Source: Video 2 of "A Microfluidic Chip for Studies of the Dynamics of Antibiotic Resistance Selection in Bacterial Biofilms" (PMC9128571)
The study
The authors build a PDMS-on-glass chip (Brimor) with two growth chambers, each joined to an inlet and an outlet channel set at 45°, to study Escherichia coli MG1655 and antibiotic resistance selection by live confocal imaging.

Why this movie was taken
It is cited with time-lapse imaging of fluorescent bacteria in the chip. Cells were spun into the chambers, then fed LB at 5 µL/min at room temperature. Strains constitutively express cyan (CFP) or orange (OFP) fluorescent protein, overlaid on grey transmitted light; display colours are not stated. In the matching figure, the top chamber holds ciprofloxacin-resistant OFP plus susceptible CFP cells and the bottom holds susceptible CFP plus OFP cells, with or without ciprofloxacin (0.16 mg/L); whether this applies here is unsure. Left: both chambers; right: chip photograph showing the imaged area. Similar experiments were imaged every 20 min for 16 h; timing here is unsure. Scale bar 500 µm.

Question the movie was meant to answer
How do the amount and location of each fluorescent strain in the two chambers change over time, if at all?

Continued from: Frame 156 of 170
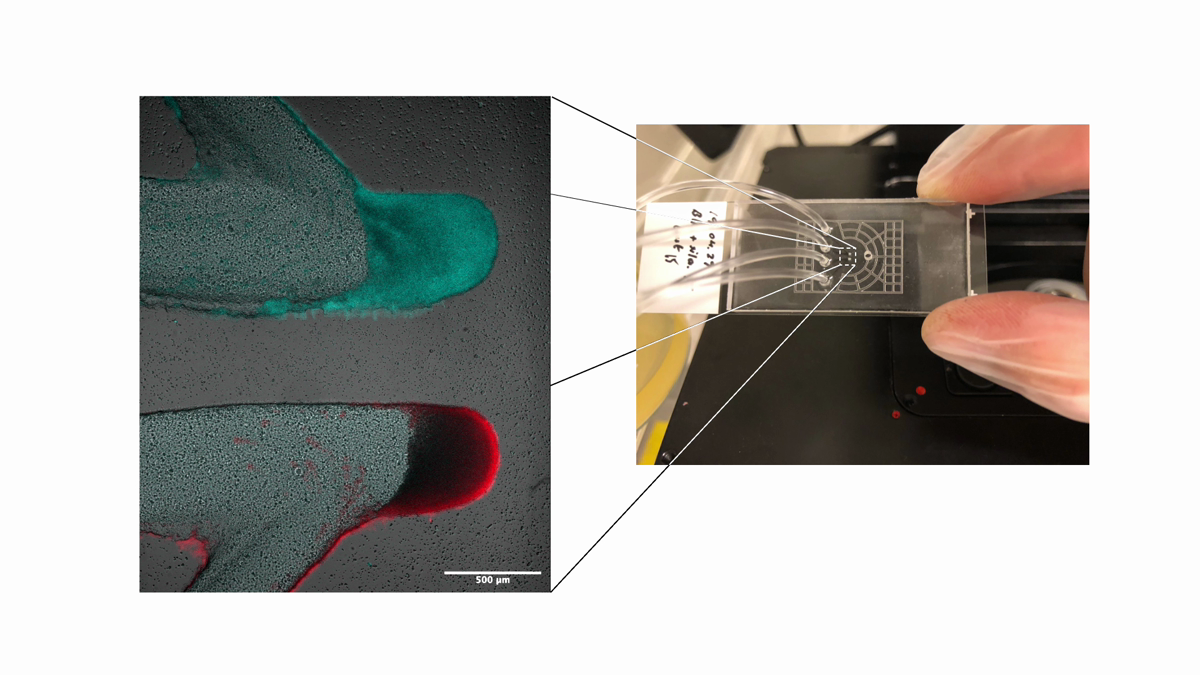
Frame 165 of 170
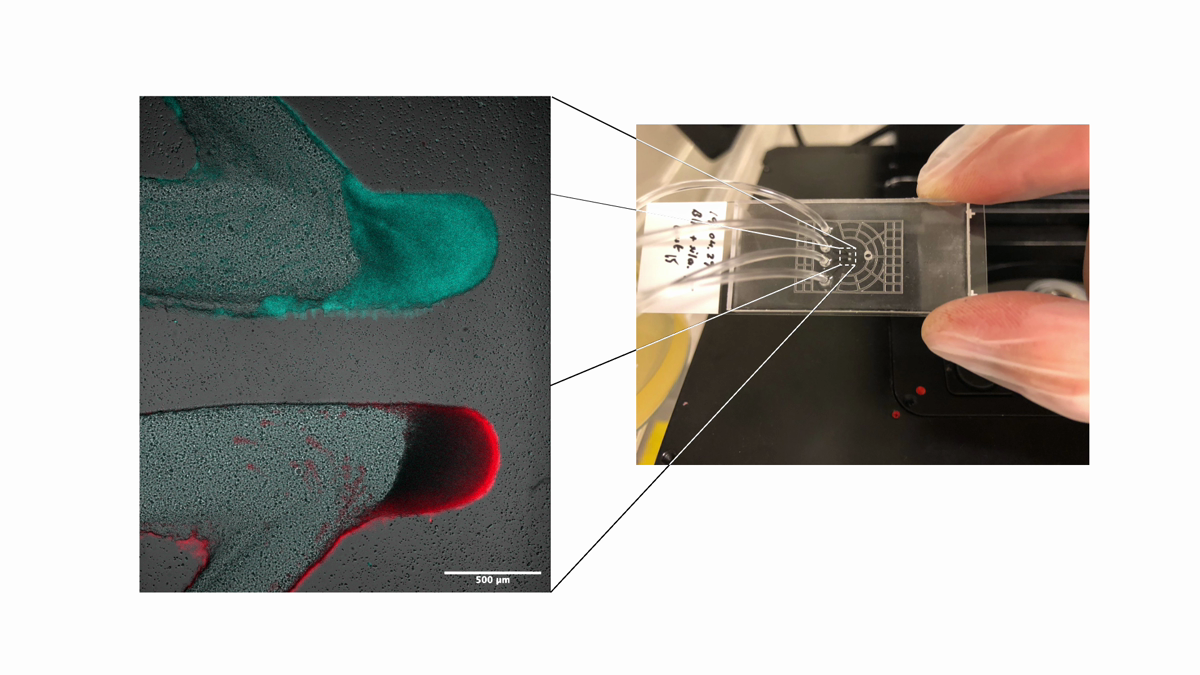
CFP cells are still gaining ground, now clearly beside the upper wall, so their front changes from nearly upright to slanted. There and mid-chamber it moves roughly 50-85 µm into the medium and past the junction corner, while the lower half advances less. Bright strands fan back from that corner beside a dim zone that extends with the front. This looks like packed cells being pushed and sheared as the plug expands, though uneven density could do the same. The rounded CFP crevice patch enlarges and brightens in place, which supports local growth in shelter, and the flecks in the open chamber nearly double in area.

OFP cells regain about 40-55 µm along the upper and lower parts of their front but almost nothing at its middle, so growth again exceeds loss over most of the edge. Their core stays dark while the rim brightens by about 15%. The attached OFP spots spread by about 40%, drawn out into short tails that point toward the angled channel; daughter cells probably settle downstream of founders, if flow runs that way. Neither plug shows clear invasion by the other strain.

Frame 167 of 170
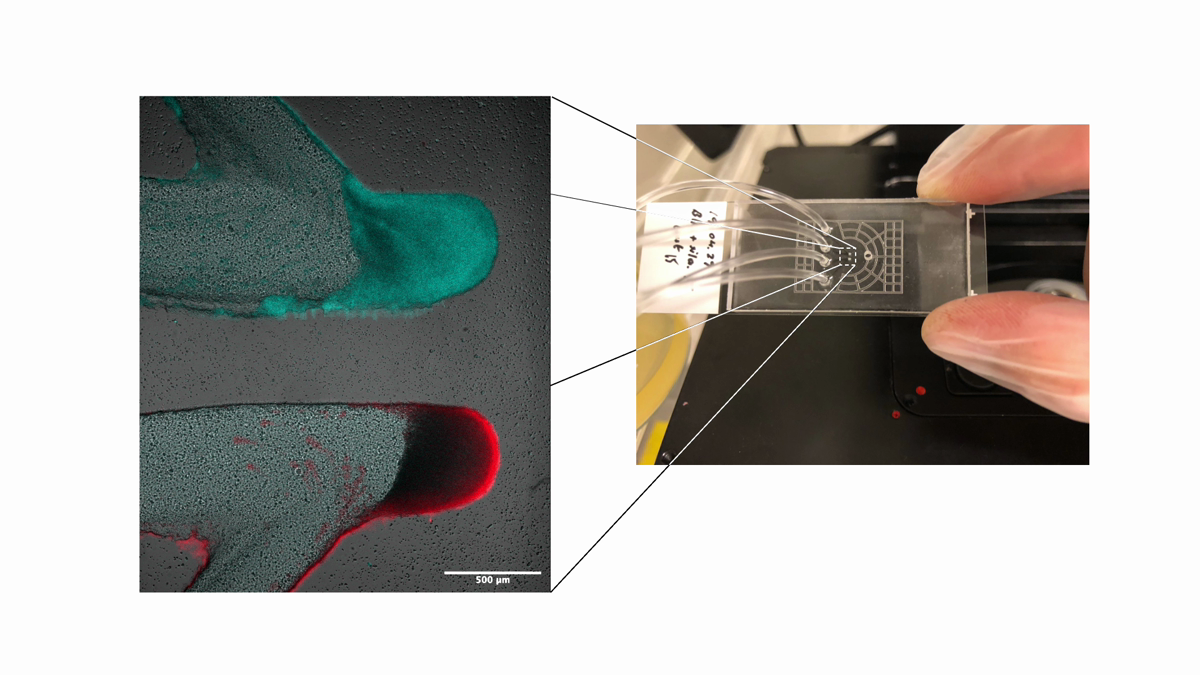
These frames repeat one image, so they add no new moment of growth: each time point in this movie is held for four or five frames. The unchanged fronts therefore say nothing about whether growth, detachment or flow had slowed.

What the image does give is the final state of both populations. CFP cells fill their blind end to a slanted front past the junction corner, with dimmer biomass behind the upper front and a bright colony in the crevices. OFP cells are dim in the core and bright at the wall, which fits supply gradients and packing.

Faint CFP flecks dot the open part of the upper chamber, where none stood out early on, so sparse attached cells probably live there too. The OFP spots carry short tails that curve toward the angled channel, so daughter cells may be settling downstream of attached founders.

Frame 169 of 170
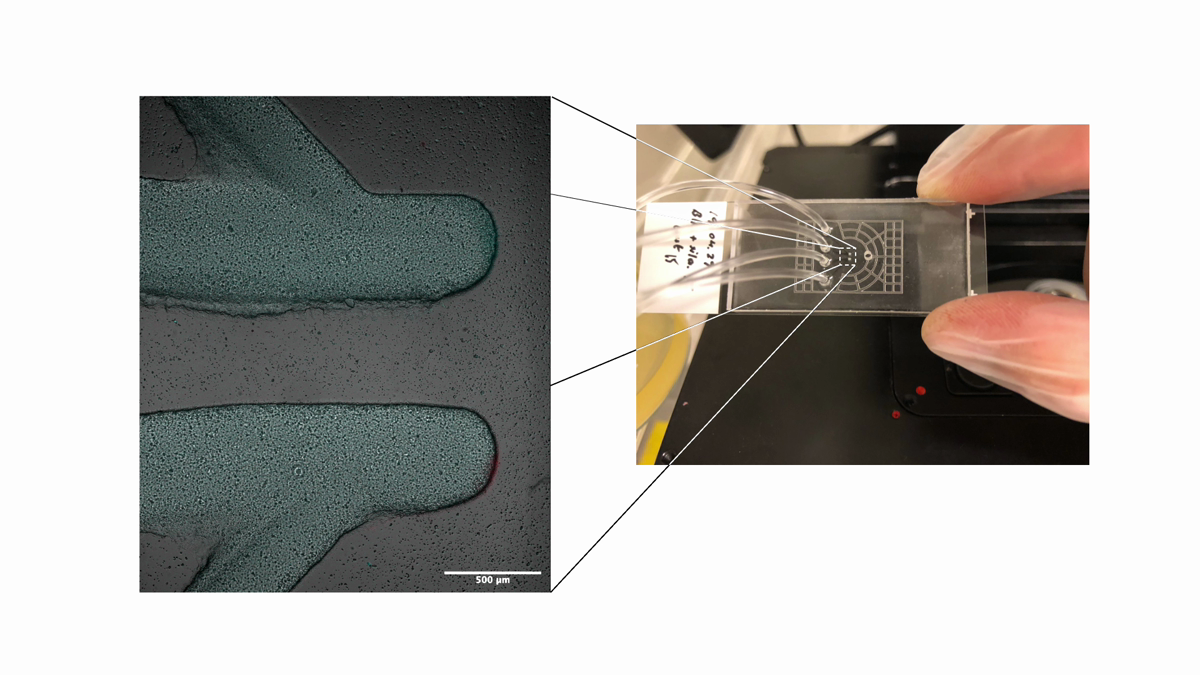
The populations have almost certainly not collapsed here: the movie restarts, showing the freshly seeded state again. Both plugs, the OFP spots and the CFP crevice colonies vanish together, leaving only the thin CFP lining and OFP crescent seen at the start. Real detachment, or killing by ciprofloxacin if present, would be unlikely to clear both separate chambers so completely and recreate that founder pattern.

The jump does put start and end side by side. CFP and OFP cells each expanded from founders at the wall to fill most of a blind end, and later occupied crevices and channel walls where little or no signal was visible at first. The OFP core, now dark, began as clear, grainy medium, so its darkness arose with the biomass. Founder placement and shelter probably set this layout. The CFP-channel haze in the open medium is nearly the same strength at start and end in both chambers, as expected if LB autofluorescence causes it. The open upper chamber does transmit a little less light at the end, which fits a sparse film of CFP cells growing there.

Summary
E. coli seeded into the blind ends of two chambers grew from thin wall linings into dense plugs. Shelter from flow probably let founders stay and their descendants pack there, while flow at the junction limited spread. The movie holds 39 images, each shown for four or five frames, so times are frame numbers; at 20 min per image, which is unconfirmed, it would span about 13 h.

OFP cells brightened first, clearly from about frame 15, and CFP cells expanded rapidly from about frame 36. By frame 57 both had moved inward from the walls, as an OFP wedge and a CFP band. OFP cells then spread along the walls and formed attached colonies from about frame 100, which kept growing. Advance was broken by sudden losses, probably detachment: CFP crevice patches at frame 91, the lower OFP front at 122, CFP leading tips at 135 and 143, and a strip of OFP front at 152. The CFP plug passed the junction corner by frame 156 and kept advancing to 165, when OFP cells were regaining ground too. Frame 169 shows the starting image again, a restart rather than collapse.

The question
Mostly answered for location: visible CFP cells stay in the upper chamber and OFP cells in the lower, each expanding from the end wall (frames 1, 57, 117, 156). The CFP front finally lies roughly 0.7-0.8 mm from the end wall and the OFP front roughly 0.5 mm. CFP covers about 0.5 mm² and OFP, walls and spots included, about 0.35 mm². CFP also occupies lower crevices, the channel wall and sparse flecks; OFP occupies walls and spots near the junction.

Cell number is less certain, because brightness depends on protein maturation, oxygen and light loss, and a few cells of the other strain could go unseen. No visible strain replaces another, so the movie shows no resistance selection, and without known drug conditions or visible mixing it cannot test it.

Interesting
First, both strains brighten at the end wall, dim and brighten again (OFP peak about frame 43, low about 90; CFP peak about 47, low about 95), while the OFP core loses most of its transmitted light. The background stays steady, so display scaling is not the cause. Oxygen shortage could stop maturation early: in E. coli MG1655 biofilms mCherry stalled sooner than GFP as oxygen fell [PMC6037777]. Denser packing at the wall could then raise the signal later. The pattern is certain, the cause is not. Swapping fluorophores, z-stacks, an oxygen sensor and live/dead staining would separate these.

Second, OFP spots in the open chamber enlarge in place and grow tails toward the angled channel (frames 100-165), and CFP flecks appear in the upper one. Attached founders are probably dividing under flow, with daughters settling downstream. Confidence is moderate, because flow direction is not shown. Tracer beads or reversed flow would test it.

Third, bright CFP strands shift and fan from the junction corner (frames 143-165), suggesting that growth pushes and shears packed cells, perhaps alongside flow. Confidence is moderate. Tracking sparsely labelled cells at different flow rates would distinguish movement from local brightening.

